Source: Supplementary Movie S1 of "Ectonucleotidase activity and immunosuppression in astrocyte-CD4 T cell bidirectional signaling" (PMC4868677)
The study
The authors culture purified primary astrocytes from newborn mice, alone or with resting or activated CD4 T cells, and test how each cell type affects the other, including astrocyte calcium signalling and extracellular ATP.

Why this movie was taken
It is one of a pair made to compare astrocyte calcium activity in the two culture conditions. Cells are loaded with the calcium dye Oregon Green (greyscale, brighter when calcium rises) and imaged by widefield fluorescence with a 40X objective, with no stimulus described. It is a single panel of 500 frames. The methods state 2 Hz for 500 s, which does not match the frame count, so the frame interval is unsure. No clock or scale bar is visible.

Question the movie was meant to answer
Does calcium in individual astrocytes change over time under this culture condition, and if so in which cells and with what pattern?

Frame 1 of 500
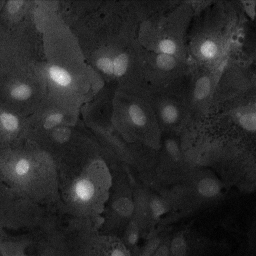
The system is a near-confluent sheet of cultured astrocytes: broad, thin, polygonal cells that meet or overlap at their edges, each with an oval nucleus. In astrocytes generally, ATP acting on P2Y receptors drives IP3 production, which opens IP3 receptors on the endoplasmic reticulum. Calcium enters the cytosol and diffuses into the nucleus, then SERCA and plasma-membrane pumps clear it over seconds to tens of seconds. Connexin gap junctions and released ATP can pass the signal to neighbours (PMC5640625). With no stimulus described, the recording tests whether these cells signal spontaneously, and whether they do so singly or together.

At this moment the cells differ widely in Oregon Green signal. A few have bright nuclei and a visible cytoplasm that ends sharply at the border with dimmer neighbours, so dye content or calcium differs cell by cell. Nuclei outshine the thin cytoplasm, probably because the cell is thickest there and the dye collects in them. Some cells contain dye-free vacuoles or droplets, and some nuclei lie in touching pairs, from binucleate, recently divided or overlapping cells.

Because this dye is not ratiometric, a bright cell may simply be better loaded, so one frame cannot show who is active. No small round lymphocytes are seen. The companion recording does contain small round bodies that move among the astrocytes, probably T cells, so their absence here supports the astrocyte-alone condition without proving it.

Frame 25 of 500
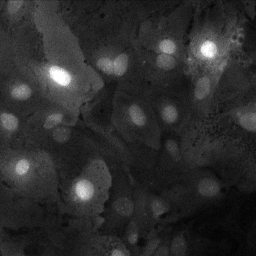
Individual astrocytes are raising their calcium asynchronously, without visible stimulation. The large elongated cell rises first: its signal climbs gradually to about frame 17 and then stays high, in both the nucleus and the whole cytoplasm out to its long extension. A second astrocyte, with streaked, radiating cytoplasm between the upper nuclear pair and the vacuole-rich area, fires mostly after frame 22, in its nucleus and in the surrounding cytoplasm. Dye loading cannot change this fast, so these are probably real calcium rises, most likely IP3-driven store release with calcium spreading into the nucleus, though calcium entry is not excluded.

Meanwhile a cell at the top corner beyond the vacuoles dims markedly, and the left-edge nucleus loses about a fifth of its signal, consistent with calcium being cleared after earlier rises. The paired-nucleus cells lying between the two risers stay nearly steady, so no wave is seen linking them. This favours cell-autonomous activity, although patchy ATP signalling remains possible.

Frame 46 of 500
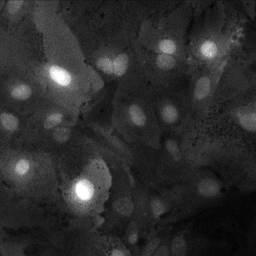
A third astrocyte now fires while the second recovers, so activity continues cell by cell. Before it does, a thin band of cytoplasm crossing the scallop-edged cell's lobe, and reaching beyond the lobe's sharp margin, brightens around frames 33 to 36. Because it extends outside that margin, it probably belongs to a thin overlapping cell. The scallop-edged cell's nucleus then climbs from about frame 40, and by 44 to 46 the cytoplasm beside the nucleus, on the side away from the lobe, flares sharply. This probably reflects store release that begins in the thicker, nucleus-rich part of the cell. The order suggests that the overlapping cell may have prompted it, through gap junctions or ATP, though one sequence cannot exclude coincidence.

The radiating astrocyte beside the vacuoles peaks near frame 29 and stays high to about 32, then fades in both nucleus and cytoplasm, as expected when SERCA and plasma-membrane pumps outpace release. The elongated cell remains elevated with only a small dip, a more sustained rise, although part of its nucleus is saturated.

The nearest bright-nucleus neighbour dims slightly as the third cell fires, and no front crosses the cells between the active ones. That again argues against a sheet-wide wave; a thin strand nearby brightens only faintly.

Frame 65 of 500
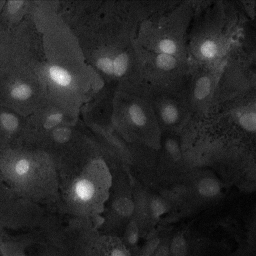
The two most active astrocytes are now both recovering, with clearance outpacing calcium supply. In the scallop-edged cell, the lobe joins the response late, peaking near frame 49, just after the cytoplasm around the nucleus. Both then dim to frame 65. The cell's nucleus fades visibly only after about frame 55. Nuclear calcium may lag because it must largely diffuse out to reach SERCA and plasma-membrane pumps, but saturation could hide an earlier fall. The decline is slower than the abrupt rise, as expected if a brief burst of store release is followed by pumping.

The elongated cell's nucleus and extension dim over the same interval, as its long elevation winds down. Most other nuclei hold steady, so bleaching or lamp drift is an unlikely cause. These cells rose at different times, so their overlapping recovery need not mean coupling.

In the upper nuclear pair, the dimmer nucleus brightens from about frame 58, with the cytoplasm around it, a slow, weak rise. A very dim cell in the dark corner far from the others flares briefly near frame 62 to 64, nearly doubling its faint signal, so even a poorly loaded cell can be active. No wave crosses the sheet.

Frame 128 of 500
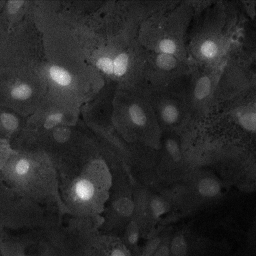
Spontaneous firing passes through neighbouring astrocytes in turn, with two kinetics. In the upper nuclear pair, the dimmer partner nucleus and its cytoplasm rise slowly and peak around frames 84 to 90. The upper cell then flares from about frame 86, starting at the margin beside the radiating cell and reaching its far lobe by 92, and has mostly recovered by 107 to 112. A slow rise followed by a brief transient with separate timing suggests two overlapping cells, the second showing rapid store release and prompt pumping.

As the upper cell flares, the cytoplasm bordering it, which belongs to the cell with side-by-side nuclei, begins to rise at about frame 90. The signal reaches the two nuclei only around 112, and both then stay high to 128. Calcium therefore advances across this one cell over about 20 frames, probably by regenerative release or diffusion of IP3. The shared nuclear timing favours a binucleate astrocyte, and its response is longer, perhaps from continued IP3 production or calcium entry.

The sequence partner, upper cell, binucleate cell fits slow coupling by gap junctions or ATP, though chance is possible. Elsewhere, the top-corner cell flares near frame 80, the thin band over the scallop-edged cell's lobe brightens around 104 to 113 without a full burst in that cell, and a process at the left edge lights at 127 without its bright-nucleus neighbour following. The elongated cell's extension settles to rest by about 90.

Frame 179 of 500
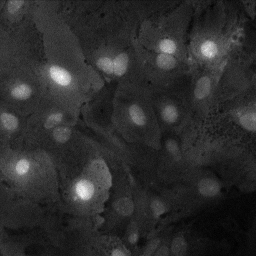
The binucleate astrocyte is now clearing its calcium, and its two nuclei fall together as they rose together. Both stay fairly bright to about frame 137, fade mostly by frame 153 to 162, then level off, while the broad cytoplasm around them dims as well. This matched decline strengthens the reading of one shared cytoplasm, although tight coupling would look similar. The gradual fall fits SERCA and plasma-membrane pumps overtaking a waning supply. The process at the left edge has lost much of its signal by frame 137, so its response was brief and local.

Other cells take over. The upper of the two dim nuclei below the elongated cell gives two short transients, near frames 132 and 142. The lower one then rises around frame 154 and stays raised. From its surroundings the signal reaches the thin overlapping cytoplasm that crosses the scallop-edged cell's lobe by about 171 to 175, and this band is bright at 176 to 179. That is a slow, local spread, probably by IP3 diffusion, gap junctions or ATP. The scallop-edged nucleus, after a low, broad rise around frame 140, is only starting to climb again.

The dim dark-corner cell flares again near 162. The elongated cell's extension stands out more only because the cytoplasm beside it darkens; its own signal is unchanged. By frame 179 the dimmer nucleus of the upper pair is slightly brighter, perhaps the start of another response.

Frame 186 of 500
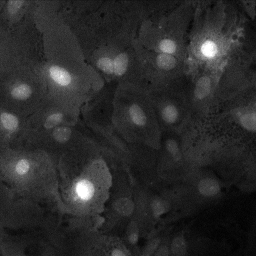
Two well-separated astrocytes raise their calcium almost together, and both are repeating earlier responses. The scallop-edged cell's nucleus climbs from about frame 180, and the thin cytoplasm beside and below it flares at 183 to 186, so its stores have probably refilled since the burst near frame 46. The lobe does not yet join: the band of overlapping cytoplasm that was bright across it at 179 fades slightly first. As before the earlier burst, that band led the scallop-edged cell by several frames, which makes local triggering by gap junctions or ATP plausible.

The radiating astrocyte beside the upper nuclear pair, which first fired near frame 25, begins again at about 179 to 181, first in the cytoplasm facing the pair and then in its nucleus and streaked cytoplasm, consistent with store release throughout the cell. The oval nucleus just below it stays steady, so the signal does not visibly pass to that neighbour. The dimmer nucleus of the upper pair continues its slow rise, modestly, and the left-edge nucleus also starts to climb after 179.

Cells between the two main risers remain quiet, which makes coincidence more likely than a wave joining them.

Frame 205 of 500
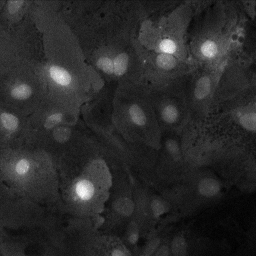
The radiating astrocyte is clearing its calcium just as both cells of the upper nuclear pair rise beside it. Its cytoplasm and nucleus dim progressively after about frame 189, so this was a fairly brief transient, with pumps overtaking store release.

The upper cell of the pair brightens first, at about frame 189, along the margin facing the radiating cell. The signal sweeps across it to the far lobe by 199, and its nucleus is still high at 205. This is its second visible response after the flare near frame 96, so its stores have probably refilled. Its partner nucleus also responds, climbing unevenly since about 180 to roughly 30% above rest by 205. It follows its own slower course, which still suggests two overlapping cells.

The entry of the signal at the shared border, about 8 frames after the radiating cell's rise, makes gap-junction or ATP coupling more plausible. However, the oval nucleus below the radiating cell stays steady, and the upper cell fired near 96 without this neighbour leading, so chance remains possible.

The scallop-edged cell's lobe brightens strongly to a peak near frame 195, several frames after its perinuclear cytoplasm, then both fade. The lobe therefore belongs to this response, reached late by diffusion or regenerative release. The top-corner cell also responds, peaking near 196.

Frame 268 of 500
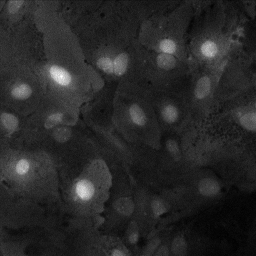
Calcium activity passes to other astrocytes as the upper nuclear pair recovers. The upper cell's nucleus and bordered cytoplasm dim by about frame 215 and stay low. Its partner nucleus peaks near 207 and declines more slowly, to rest by about 237, so the two cells clear calcium at different rates.

Near frame 215, the cell holding the upper of the two dim nuclei below the elongated cell flares in its nucleus and sharply edged cytoplasm, then is back down by 226. This suggests brief store release, as in its earlier short transients. By 222 to 229, the round-nucleus cell at the centre brightens along with the thin process that reaches toward the binucleate cell, then fades through 237 to near its earlier level by about 257. The neighbouring oval nucleus and its surrounding cytoplasm rise by only about a tenth, so local gap-junction or ATP coupling is possible, though overlap could explain it. A small cell far below it flares at nearly the same time, peaking near 225, across cells that stay quiet, so coincidence is likely there.

The dim dark-corner cell fires again near 255, its third flare after 64 and 162, at a strikingly even spacing that suggests an intrinsic rhythm. The left-edge nucleus finishes a slow decline from its peak near 190. The elongated cell's extension creeps up by about a tenth late on, the start of a slow rise or a small drift.

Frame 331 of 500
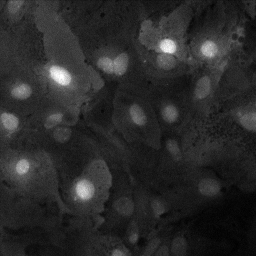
Spontaneous firing recurs in astrocytes that were active earlier, so their stores have probably refilled. The scallop-edged cell flares at about frame 280 to 289, and by 299 its cytoplasm has largely recovered while its nucleus is still falling. This fits brief store release, prompt pumping in the cytosol and slower nuclear clearance. This time its lobe brightens with the nucleus, with no clear lag, and the thin band beside the lobe again rises first, near 272.

The bright-nucleus neighbour rises sharply at 284, peaks at 287 and is back by 299. With the left-edge process near it also brightening weakly at 285, local ATP or gap-junction coupling is plausible, although this neighbour did not join the bursts near 46 or 186.

The elongated cell then fires through its nucleus, cytoplasm and extension, steeply by 299, holds to about 320 and declines through 331, again a longer response. The dim nuclei between these cells stay quiet, so no wave links them.

The left-edge nucleus climbs gradually from about 300. The upper cell of the nuclear pair starts a third flare at about 315, at the margin facing the radiating cell, and the signal reaches its lobe by 324 to 328, with little change in its partner nucleus. Starting again on that side suggests a preferred initiation site, since the radiating cell is quiet this time. Such repetition favours intrinsic, loosely timed release.

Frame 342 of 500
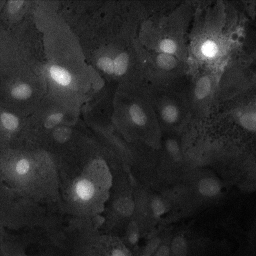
Two adjacent astrocytes again respond in succession, but in the reverse of their earlier order. The upper cell of the nuclear pair clears its calcium from about frame 331. Its thin lobed cytoplasm fades largely by 338, while its nucleus falls more gradually, consistent with pumps acting in the cytosol and nuclear calcium draining by diffusion.

As it recovers, the radiating cell begins to rise, first at about 333 in the cytoplasm facing the pair, then by 339 to 340 in the cytoplasm on its far side, with the nucleus climbing through 342. This is at least its third response, after those near 29 and 188, so its stores have probably refilled again. The near-saturated nucleus may hide the true peak.

In the earlier sequence the radiating cell led; now it follows, and its signal enters from the shared border. Short-range ATP or gap-junction signalling could work in either direction, but a preferred initiation site on that side and two independent cells could also produce both orders. The oval nucleus below rises by about a tenth, partly perhaps from streaked cytoplasm lying over it, and the pair's partner nucleus stays nearly steady, so any coupling is selective. The elongated cell is still above rest but falling steadily.

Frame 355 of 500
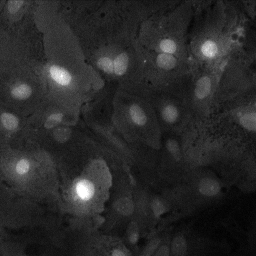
The radiating astrocyte is now clearing its third response. Its nucleus and streaked cytoplasm stay high to about frame 344, then dim together through 355, a fairly brief transient that fits store release being overtaken by SERCA and plasma-membrane pumps.

As it recovers, the partner nucleus of the adjacent pair and the thin cytoplasm around it rise slowly and weakly after about 346, while the upper nucleus stays level. This independence again points to two overlapping cells. ATP or gap-junction spread from the radiating cell is possible, as this partner also rose alongside that cell's second response. It also rose near 84 without such a lead.

Far from this group, the scallop-edged cell starts at least its fourth rise. Its nucleus brightens from about 347 to 351, and the cytoplasm around the nucleus is bright by 355, while its lobe has barely begun. This is the same nucleus-first, lobe-later order as near 186. The thin band beside the lobe brightened weakly before it, as in earlier bursts. Its bright-nucleus neighbour does not join and stays level, weakening the coupling I suggested near 284. The left-edge nucleus is falling after its slow climb, and the elongated cell has returned close to rest.

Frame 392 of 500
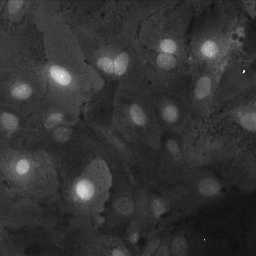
The scallop-edged astrocyte completes its fourth rise and clears it, and the sheet then reaches one of its quietest moments, near frame 373. The cell's nucleus and perinuclear cytoplasm stay high to about frame 361, and by then the lobe is bright too, a few frames behind. Calcium probably began near the nucleus and reached the lobe by diffusion or regenerative store release. Nucleus and lobe fade through 367 to 373, then more slowly to 392. The quick then slower fall fits pumps lowering calcium towards rest, although saturation hides the nuclear peak.

Its bright-nucleus neighbour stays nearly level, further weakening the case for consistent coupling. The dim dark-corner cell flares near 359, again about a hundred frames after its last. The partner nucleus of the upper pair peaks weakly near 361 and declines.

After the lull, new rises begin slowly. The cytoplasm of the binucleate cell nearest the upper pair climbs from about 376, with its nuclei following only slightly by 392, much as its first response began at that end. A dim cell bordering the scallop-edged cell starts to brighten, and the top-corner cell begins a flare at about 388. The elongated cell stays at rest; its weaker contrast at 392 comes from a one-frame lift in background. No wave crosses the sheet.

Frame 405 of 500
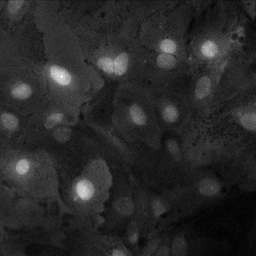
The sheet is not silent here: no bright burst occurs, but three astrocytes are raising or holding calcium slowly. The binucleate cell keeps ramping. Its cytoplasm nearest the upper pair leads, and both nuclei climb together, only about 10% over these frames, so store release or calcium entry is still building. The dim cell bordering the scallop-edged cell also brightens, and by 402 to 405 the signal fills it out to its tongue beside that neighbour. The top-corner cell peaks near 395 and is falling by 405. At the end of the interval, the thin process between the binucleate and round-nucleus central cells begins to brighten, before that central nucleus changes.

The nuclear pair, the radiating cell and the central nuclei hold nearly level. The scallop-edged cell stays near rest even as its dim neighbour's signal reaches its edge, so contact with an active cell is not enough to trigger it. Incompletely refilled stores could account for that, but this dye reports cytosolic and nuclear calcium, not store content. The elongated cell shows no rise.

The background lift at frame 392 is gone in the next frame and affected the whole field at once. That is an illumination or background change, not coordinated calcium signalling.

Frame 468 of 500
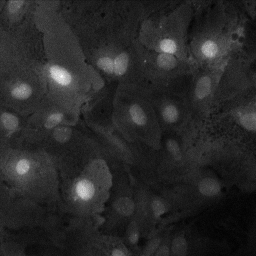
Astrocytes fire in turn, so release recurs cell by cell after stores have had time to refill. The thin process beside the binucleate cell, lit since about 405, is followed by the round-nucleus central cell, which peaks near 415 and fades by 426. The binucleate astrocyte rises in both nuclei together, about 20 frames after its far cytoplasm. It stays high to about 427 and declines through 457, repeating its longer response and the same direction of spread, which again favours one shared cytoplasm. Spread across the border to the round-nucleus cell is plausible, but that cell did not follow the binucleate cell's first response.

The scallop-edged cell flares by 437, lobe included, a few frames after its nucleus, and its cytoplasm has recovered by 447. The upper cell of the nuclear pair flares by 457, from the margin facing the radiating cell to its lobe, and is mostly cleared by 468, while its partner nucleus rises only weakly. The elongated cell stays at rest until about 465, when its extension just begins to rise.

The dim dark-corner cell flares near 459. Its five flares are about 93 to 104 frames apart, the most regular rhythm seen, and the upper cell's flares, near 96, 203, 330 and 458, are fairly regular too. That fits an intrinsic release-and-refill cycle in each cell. The oval central nucleus stays quiet, and no sheet-wide wave appears.

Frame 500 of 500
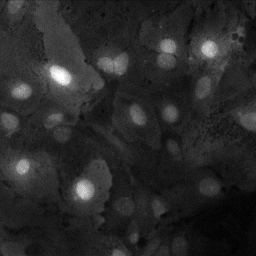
The elongated astrocyte ends the recording in another whole-cell calcium rise, its third. Its nucleus, surrounding cytoplasm and extension strengthen from about frame 470, are clearly high by 484, peak near 494 and remain high at 500. As in its earlier long responses, supply seems to keep pace with pumping, perhaps through continued IP3 production or calcium entry; near-saturation hides the nuclear peak. The adjacent left nucleus rises by about a tenth over the same frames, possibly from weak coupling, while the binucleate astrocyte stays level. The radiating astrocyte begins to brighten over the last five frames, about 160 frames after its third response began, close to its earlier spacing. A cell at the field margin beyond the scallop-edged cell also lights near 496 after a long silence.

Calcium therefore changes in a subset of individual astrocytes: brief, repeated transients in the upper paired, radiating, scallop-edged and dark-corner cells, and longer elevations in the elongated and binucleate cells, while some others stay quiet. No sheet-wide wave appears. Within this asynchronous pattern, several adjacent cells fired in succession, so slow, selective neighbour-to-neighbour coupling remains possible. This recording alone cannot show what T cells change.

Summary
These cultured astrocytes raise cytosolic and nuclear calcium cell by cell, with no stimulus described. Known astrocyte biology suggests IP3-driven release from the endoplasmic reticulum, diffusion into the nucleus, then clearance by SERCA and plasma-membrane pumps; the movie shows only the calcium changes. The elongated cell is high from about frame 17 to 49, again from 296 to about 340, and rises a third time from about 470 to the end. The scallop-edged cell responds five times, peaking near 49, 190, 284, 361 and 435. The upper cell of the nuclear pair flares near 96, 203, 330 and 458, and its partner rises more slowly near 85, 207 and 361. The radiating astrocyte fires near 29, 188 and 343 and starts again at 500. The binucleate cell holds longer elevations around 112 to 145 and 409 to 440, and the central round-nucleus cell flares near 229 and 415. A very dim cell in the dark corner flares at 64, 162, 255, 359 and 459. No wave crosses the sheet, but some neighbours fire in slow succession. Repeated firing implies that stores refill, which the dye does not measure.

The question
Yes: calcium changes over time in a subset of astrocytes, asynchronously. Brief repeated transients, with the nucleus raised for about 14 to 23 frames at half height, mark the upper paired, radiating and scallop-edged cells. Longer elevations, about 30 to 45 frames, mark the binucleate and elongated cells. Some nuclei, such as the oval central one, change by about a tenth at most. The movie answers the question clearly for which cells respond and in what order, but only partly for pattern. Durations in seconds are unsure because the frame interval is, bright nuclei saturate at their peaks, and the dye gives no absolute calcium. The companion recording contains small moving round bodies, probably T cells, which are absent here. That supports the astrocyte-alone reading, but nothing here by itself shows an effect of T cells.

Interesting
1. Single cells keep a rhythm. The dim dark-corner cell flares every 93 to 104 frames, the radiating cell at about 155 to 160, and the upper paired cell at 107, 127 and 128. Different periods in one dish suggest an intrinsic release-and-refill cycle rather than a shared driver. Confidence is moderate for the corner cell with five events, low for the others. Longer recordings, with SERCA or IP3-receptor inhibitors, would test it.

2. Calcium travels slowly and repeatably inside some cells. In the binucleate cell both responses begin in the cytoplasm nearest the upper pair and reach the nuclei about 20 frames later. In the scallop-edged cell the lobe usually follows the nucleus by a few frames. A thin band of overlapping cytoplasm beside that lobe brightens before all five bursts, though it also brightens near 105 without a full burst. Confidence is moderate, as overlap and saturation interfere. Fast confocal imaging with a membrane marker and local IP3 uncaging would test it.

3. Neighbours sometimes fire in succession: radiating then upper paired cell near 183 to 199, the reverse order near 324 to 340, and upper paired then binucleate cell near 88 to 112. Responses of adjacent cells fall within 20 frames of each other more often than randomly shifted event times predict (30 against about 19), while those of non-adjacent cells do not. The neighbour pairs were chosen after seeing the movie, so confidence is low to moderate. Gap junctions and released ATP both carry evoked waves in cultured astrocytes (PMC5640625). Apyrase or P2 blockers, gap-junction blockers and single-cell stimulation could separate these.

